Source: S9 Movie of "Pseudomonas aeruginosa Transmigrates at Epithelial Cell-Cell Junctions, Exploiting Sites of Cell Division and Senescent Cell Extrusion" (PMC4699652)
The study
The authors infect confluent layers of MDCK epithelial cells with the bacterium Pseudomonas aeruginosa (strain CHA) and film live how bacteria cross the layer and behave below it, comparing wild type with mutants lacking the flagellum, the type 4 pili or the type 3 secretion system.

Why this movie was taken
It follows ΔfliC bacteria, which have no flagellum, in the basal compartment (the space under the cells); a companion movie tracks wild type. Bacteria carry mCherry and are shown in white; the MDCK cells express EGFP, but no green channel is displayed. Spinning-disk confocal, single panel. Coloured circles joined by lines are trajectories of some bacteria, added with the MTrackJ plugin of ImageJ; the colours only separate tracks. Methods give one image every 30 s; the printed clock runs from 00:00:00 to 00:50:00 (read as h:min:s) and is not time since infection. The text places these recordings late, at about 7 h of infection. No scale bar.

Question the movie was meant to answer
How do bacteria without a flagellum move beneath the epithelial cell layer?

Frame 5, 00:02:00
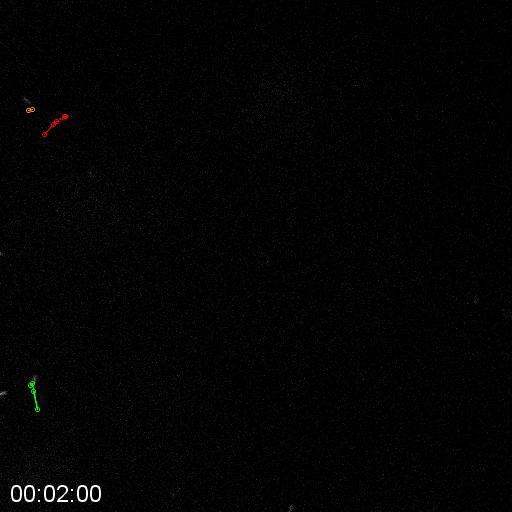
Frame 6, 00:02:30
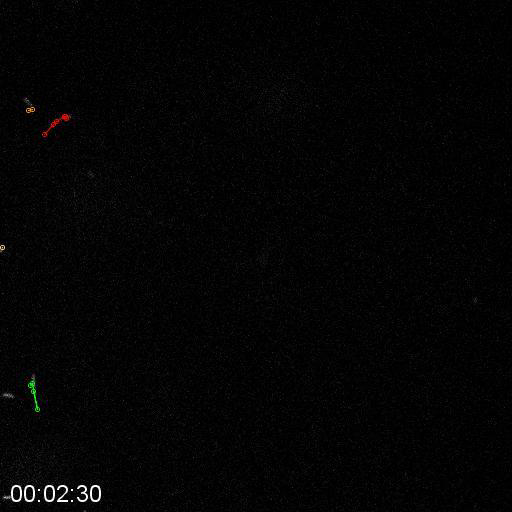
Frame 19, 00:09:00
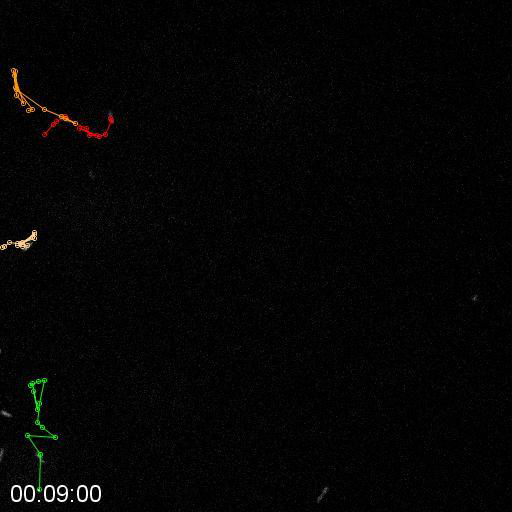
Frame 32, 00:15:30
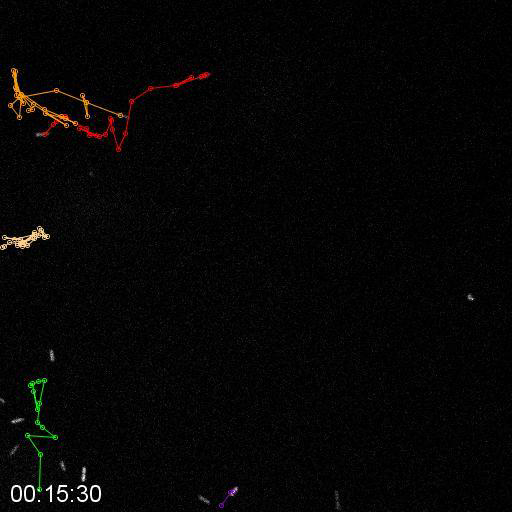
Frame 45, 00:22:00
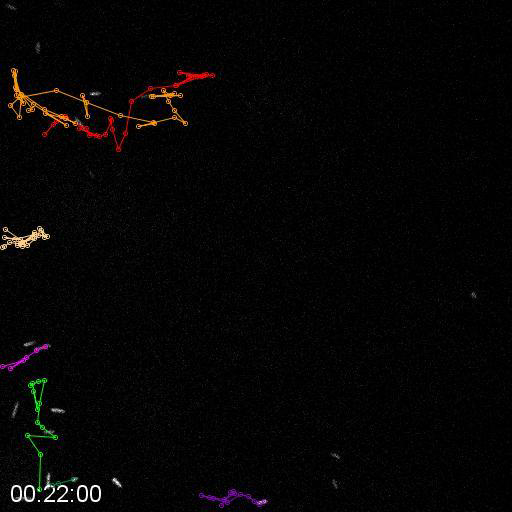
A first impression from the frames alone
At least three bacteria use the same wavy route, the last about 20 to 45 minutes after the first. The first traveller opens an undulating path. By frame 18 its neighbour runs along part of it. From about frame 55 a compact bright body appears beside the path's start, passes the same rise, and sits in the same dip from about frame 69 to 81. It then moves on toward the area where the first two bacteria ended up shuttling. Matching both the bends and a stalling place is harder to explain by chance than a single crossing. From other work, P. aeruginosa can follow deposited exopolysaccharide trails on surfaces, and a host cell border or basal gap would also channel successive bacteria. The frames cannot separate these, and one other bacterium crosses an old path without following it, so any guide is weak or local. The compact body's identity across the gaps between sampled frames is assumed.

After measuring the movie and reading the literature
One bend revisited by bacteria; chance not excluded
Under an epithelial layer, two later bacteria without flagella passed along one curved stretch used by an earlier one, but across the film old paths were not followed more often than chance allows, so guidance is not shown.

Tests against the idea come first. When every automatic track was compared with drawn paths at least ten minutes old, 1 of 22 testable tracks followed one at p 0.05 or less, as chance predicts, and that one was the compact body itself. The test is blunt: it also found 0 of 23 in the wild-type movie, so it cannot prove absence. Cell borders cannot be recovered in this movie, and no EGFP display, polymer stain or polymer mutant is available. The cause is therefore untested.

What is seen is narrower than the first reader's claim. Three bacteria used one bend. The compact body is almost certainly one bacterium from frame 53 to 82. It passed the first traveller's rise at frame 57, rested beside its line, and sat in its dip at frames 69-82, some 25-36 minutes after the first. Its mean distance was 2.5 pixels, against about 9-12 for shifted or rotated copies (p 0.002-0.03, uncorrected). It then left the line, skipped the sharp V, and ended beside the shuttling area, not in it; two jumps there are joined by appearance only. A faint rod the reader missed used the bend at frames 45-58 (p 0.035-0.09). The reader's orange bacterium overlaps no more than chance (p 0.21-0.57).

Over the whole film, moving bacteria fell on ground used ten minutes earlier 1.08-1.09 times as often as when shifted, within the shifted range; the wild-type movie, thinned to the same detection number, gave about 1.3. There, used lines look like cell outlines. Of 18 drawn segments in the mutant film, 2 stood out, both on this bend, largely because one bacterium rested there.

I judge chance with hindsight about 50% likely and a local channel such as a cell border about 37%. A polymer trail is less likely: flagellar mutants of another strain make more Psl on solid medium, but general trail following should raise reuse elsewhere. A lasting imprint is unlikely, as imprints fade within ten minutes.

The paper reports junction routes for trailing wild-type bacteria and single progress for the mutant, which still twitches. Figs 1, 5, 6 and S2-S5 Figs compare no paths. The nearest work says flagellin mutants inside corneal cells follow common paths. What is left as new is one delayed return in one film. The wild-type contrast is one movie each, at different times and densities, and is only a lead.

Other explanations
1. Local channel such as a cell border or gap, about 37%. For: in wild-type S8 occupancy matches cell outlines in the averaged background (by eye); the authors say trailing wild-type bacteria mainly move below junctions; S2 Fig shows opened junctions in late ΔfliC layers. Against: no outline recoverable in S9; the compact body left the line at f83; only one bend of the film shows it.
2. Deposited exopolysaccharide trail, about 8%. For: Psl trails are reported on surfaces; ΔfliC of strain PAO1 raises Psl on solid medium. Against: general trail following should raise reuse over the film; it is 1.08-1.09. Not separable from a border here.
3. Lasting imprint in the basal membrane, about 5%. Against: S3 Fig shows imprints gone within 10 min; the return here is 25-36 min later.
4. Overlay artefact: rejected for the compact body, much brighter than the line in the blue channel; for the faint rod a partial effect on position is possible.
5. Several bacteria taken for one compact body: unlikely f53-82, possible at f82-83 and f91-92.

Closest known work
Nearest: PMC6703432 (opened in passages): flagellin mutants moving by pili inside corneal cells 'followed common paths'. Differs: inside cells; no delay or overlap test in the passages read.
PMC4699652 (source, opened): trailing wild-type bacteria share junction routes; mutants said to move singly.
PMC4109411 (Psl trails; not openable; known only through citing papers).
PMC5253354 (opened in passages): twitching bacteria follow furrows on abiotic surfaces.
PMC13556220 (opened in passages): Psl trails laid in mucin.
PMC7314104 (opened in passages): PAO1 flagellar mutants raise Psl on solid medium.
PMC10062669 (review, opened in passages): summarises the source.
Left as new: only a half-hour delayed return of two ΔfliC rods to one bend beneath (not inside) cells, not shown to exceed chance.

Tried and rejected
First pair test gave a tenfold excess; rejected because resting bodies and pale overlay were counted repeatedly. Redone with static objects subtracted: 1.08-1.09.
Cell outlines from averaged background: works in S8, fails in S9.
Detection on the minimum channel merged overlay and rods; blue channel used instead.
Path-follow counts: biased low by overlays, autocorrelated; in S8 only 2 of 29 segments had rank 0.03 or less, so a weak control.
Track-by-track test: 1 of 22 in S9, 0 of 23 in S8; the positive control failed, so it cannot prove absence.
Not run: a joint two-bacterium test corrected for choosing this path; complete tracking of every rod.

